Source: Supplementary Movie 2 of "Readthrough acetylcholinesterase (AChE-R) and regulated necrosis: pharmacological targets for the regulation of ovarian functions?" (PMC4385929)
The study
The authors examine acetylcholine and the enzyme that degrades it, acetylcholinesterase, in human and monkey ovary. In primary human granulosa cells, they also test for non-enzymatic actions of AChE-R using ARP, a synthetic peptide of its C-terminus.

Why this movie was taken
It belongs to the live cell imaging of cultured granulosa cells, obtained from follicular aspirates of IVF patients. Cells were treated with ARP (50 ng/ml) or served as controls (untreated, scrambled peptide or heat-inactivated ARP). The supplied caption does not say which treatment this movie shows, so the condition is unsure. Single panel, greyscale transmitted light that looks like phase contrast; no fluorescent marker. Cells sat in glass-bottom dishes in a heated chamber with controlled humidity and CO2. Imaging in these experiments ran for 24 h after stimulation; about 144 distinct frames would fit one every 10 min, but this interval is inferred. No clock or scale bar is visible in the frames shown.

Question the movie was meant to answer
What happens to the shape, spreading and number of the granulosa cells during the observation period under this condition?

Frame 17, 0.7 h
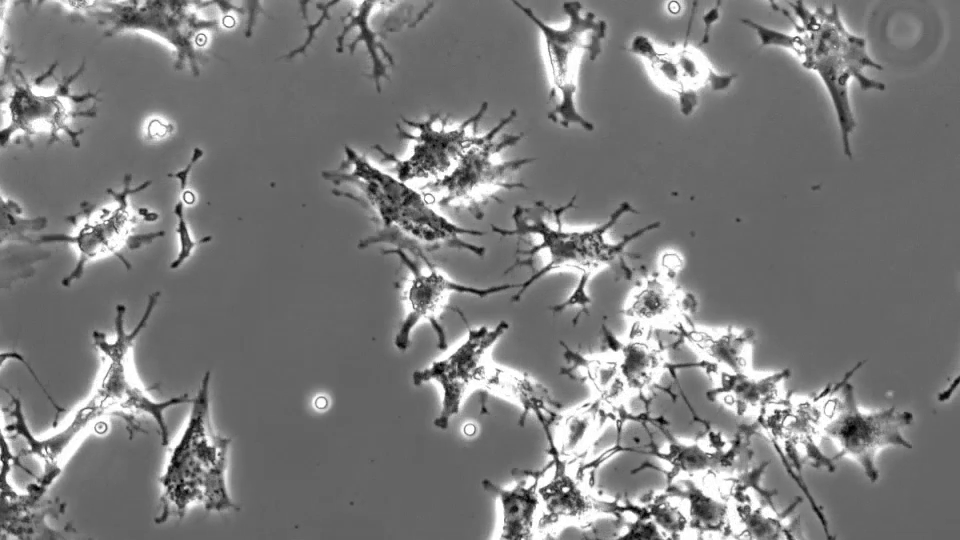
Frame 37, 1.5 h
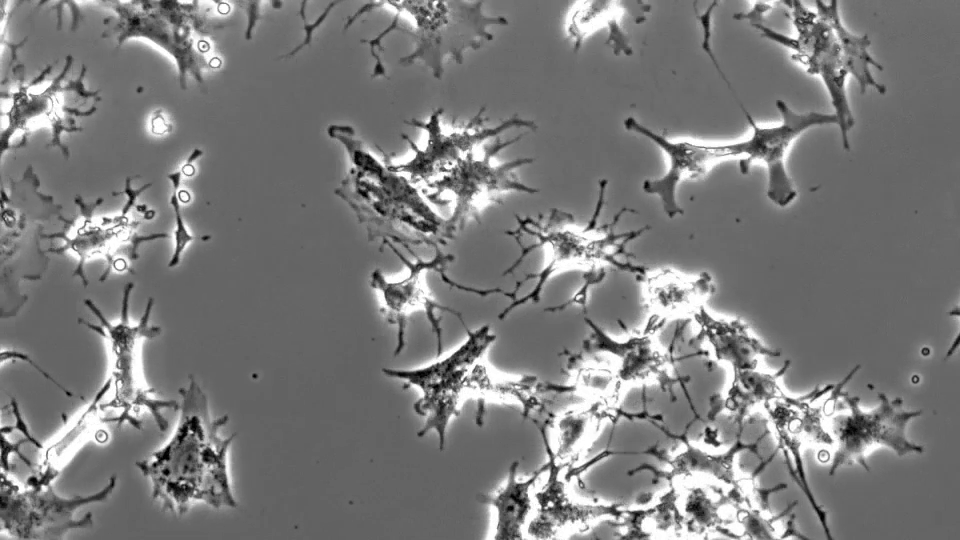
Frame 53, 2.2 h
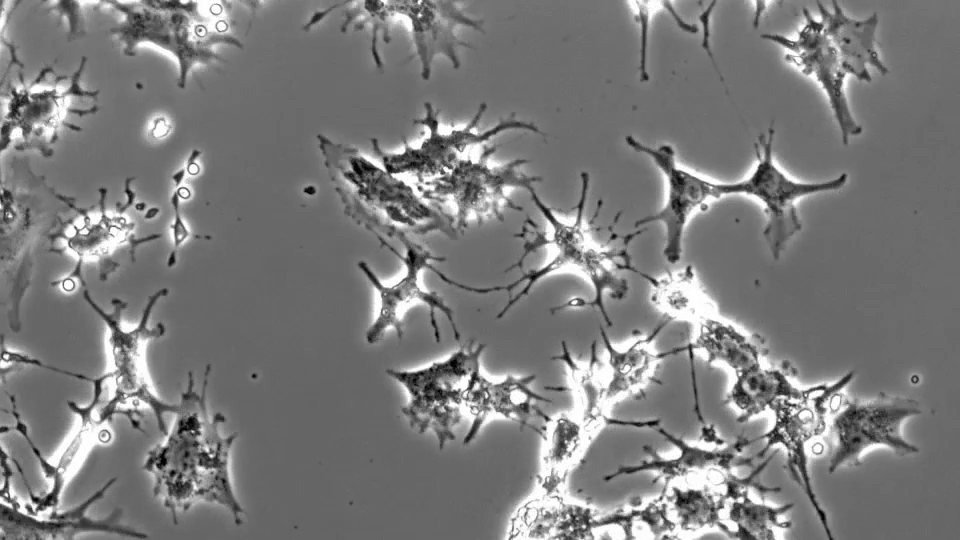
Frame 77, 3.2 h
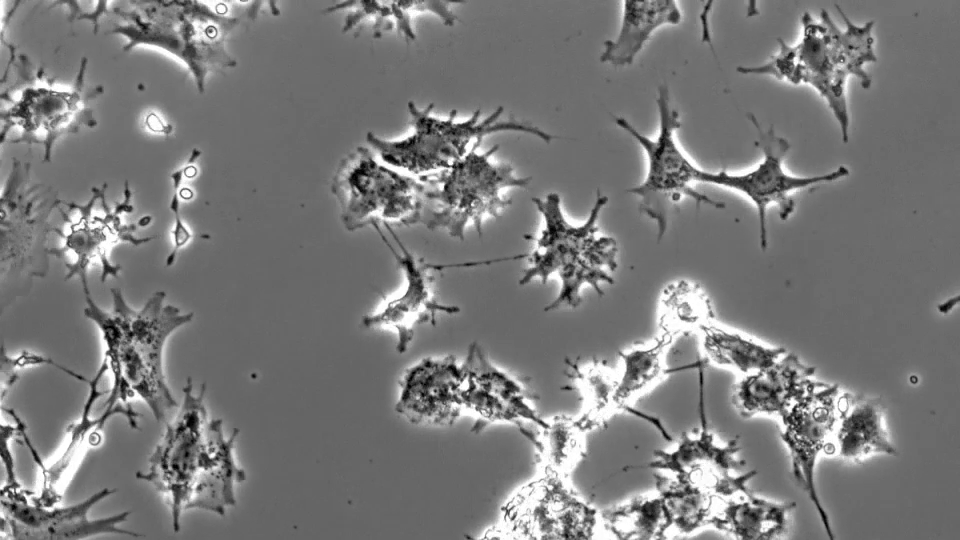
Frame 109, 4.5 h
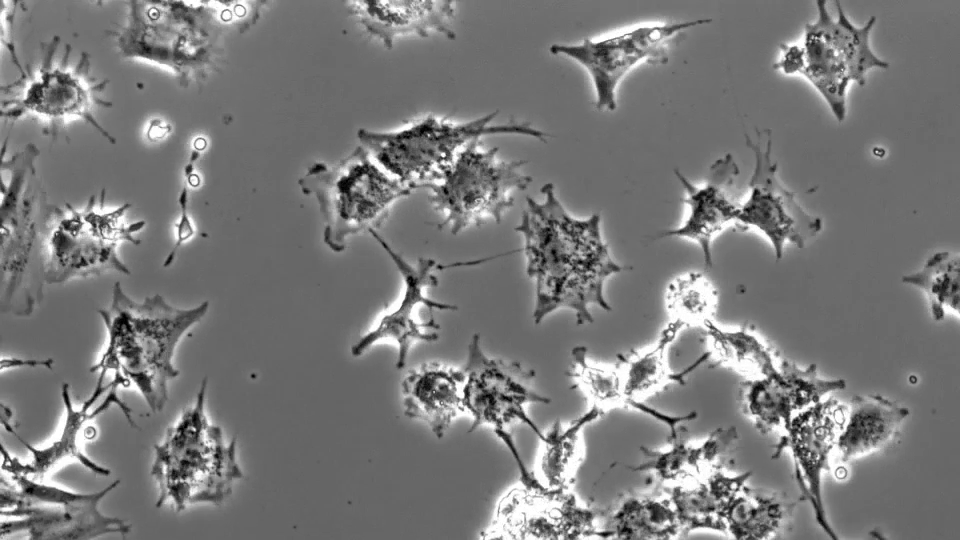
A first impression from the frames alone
Two successive likely divisions in one lineage about 12.6 h apart, in a culture expected to be non-dividing. Seen: the founder rounds and becomes two bodies at about 0.3-1.5 h. Both daughters stay in view, and the upper one becomes a smooth sphere at 12.8 h, two-lobed at 13.1 h, then two polarized bodies by 14.6 h. Known: luteinized granulosa cells are usually regarded as terminally differentiated, and a 12-13 h cycle is unusually short for a human cell. Inference: a proliferative, less differentiated granulosa cell, or a non-granulosa follicular cell, is cycling fast. The first division could also have been a late separation of a binucleate cell. The interval assumes the file spans exactly 24 h.

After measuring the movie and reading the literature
One ovarian follicle cell divides twice within 13 hours
In one film of human cells from IVF follicles, a single cell divided and about 12.5 hours later (if the film spans 24 hours) both of its daughters rounded up and appear to have divided almost together, giving four cells.

What cannot be tested here comes first: the movie has no clock, no chromatin label and no cell-type marker, and a second lineage speaks against a general fast cycle. Two families were followed for more than 12.5 h after a division; one divided again, and 0 of 2 daughters of the other did so in about 16 h.

Within those limits the claim of two successive divisions in one family holds. The movie is 144 evenly spaced distinct images with negligible drift. At the start an isolated cell is already a compact sphere; it furrows at frame 13 and two cells with separate nuclei re-spread at frame 17, joined by a bridge. That looks like the end of a mitosis rather than two overlapping cells parting. The pair stays in view, often touching, with no outsider joining.

At frames 293-305 the upper daughter retracts into a smooth sphere with condensed chromatin; it is two-lobed at 313 and two spreading cells by 317-321. From two-lobed to two-lobed is 75 image intervals. The first reader missed that the lower daughter rounds one image later. It shows a compact dark centre at 309-313, elongates at 317, blebs for about two hours and flattens into what look like two cells, still a pair at the end. Two of two daughters therefore entered mitosis almost together, but for the lower one no furrow was seen and failed cytokinesis keeps about 15%.

The hours rest on the stated 24 h of imaging and a 10 min interval given for another instrument. Mitoses of 2-4 images fit but do not prove it. If right, the cycle is 12.5 h.

The premise of a non-dividing culture is too strong. Other cells divide in this field, at frame 189 and, with two clear chromosome plates, at frame 273, and probably one at the edge. Movie 1, full of dying cells, showed none at coarse sampling.

The source-paper passages, Figure 4 and the supplementary legends concern death and confluence and do not mention these divisions. Dividing cells in IVF follicular cultures are already known: a 24 h granulosa doubling time and filmed division of follicular-fluid epithelial cells, progenitor-like cells, and MKI67 rising after three days. What is left is a single filmed two-generation family at about half that time. Whether it is granulosa or another follicular cell, and why it cycles fast, are untested. Original time stamps and identity markers would settle it.

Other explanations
(1) Late separation of a binucleate or of two overlapping cells instead of a first division: against, single compact sphere f1-9, furrow f13, bridged re-spreading cells; for, entry into mitosis is not on film; about 4%. 
(2) Rounding at f305-313 as death or detachment: refuted for the upper cell, which gives two healthy migrating cells. The lower cell blebbed for about 2 h, which looks abnormal, but survived. 
(3) Lower sister failed cytokinesis and stayed binucleate: for, no furrow seen and delayed separation; against, two nuclei with a boundary and a pair with bright gaps at f525-573; about 15%. A division perpendicular to the dish would explain the delay (inference). 
(4) True interval longer than 10 min, so an ordinary cycle of up to about 24 h: against, the stated 24 h and 144 images; about 15-20%. 
(5) Identity swap: between the sisters it is immaterial for the interval; with an outsider none was seen; under 3%. 
(6) Treatment effect: untestable, condition unlabelled. Movie 1 resembles the ARP death phenotype and Movie 2 a control (inference).

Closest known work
NEAREST: PMC4392788 (opened, passages): cells from IVF follicular fluid; doubling time of granulosa cells 24 h, of follicular-fluid epithelial cells 60 h; epithelial divisions filmed, the split described as taking about 6 h. Same: dividing cells from IVF follicular fluid, filmed. Differs: no two-generation lineage, 12.5 h cycle or sister timing in the passages read. Left as new: one filmed two-generation family at about half that doubling time, with near-simultaneous sister mitosis. 
PMC3591217 (opened, passages): review; luteinising granulosa cells were believed terminally differentiated, but stem/progenitor-like cells exist among them. Differs: no live lineage or cycle length in the passages read. 
PMC12623025 (opened, passages): MKI67 mRNA in human granulosa-lutein cultures rises at 72-96 h. Differs: bulk mRNA. 
PMC6947147 (opened, one passage): division and spindle genes in IVF granulosa cells over 30 days. Differs: expression study; no live lineage in what I read. 
PMC6303304 (not opened, abstract opening only): cell-cycle durations and sister correlations in other cells; correlated sister timing is a known kind of measurement.

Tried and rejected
Went against the reading or found nothing: 0 of 2 daughters of the f189 division divided again in about 16 h; no division recognised in Movie 1 at 40 min sampling; no furrow and a 2 h blebbing phase in the lower daughter; Figure 4a stills gave no match to calibrate time. Automatic round-blob detection hit the founder, the sister spheres, f173-185 and f437-441 cells, but also debris, and was swamped by dying cells in Movie 1, so no division rate was computed. First crops of the lower daughter lost it and were replaced by checks. Not run: marker or chromatin tests (no label), original time stamps (not in the files), size and speed measurement of the family against its neighbours. Seven literature searches in all.

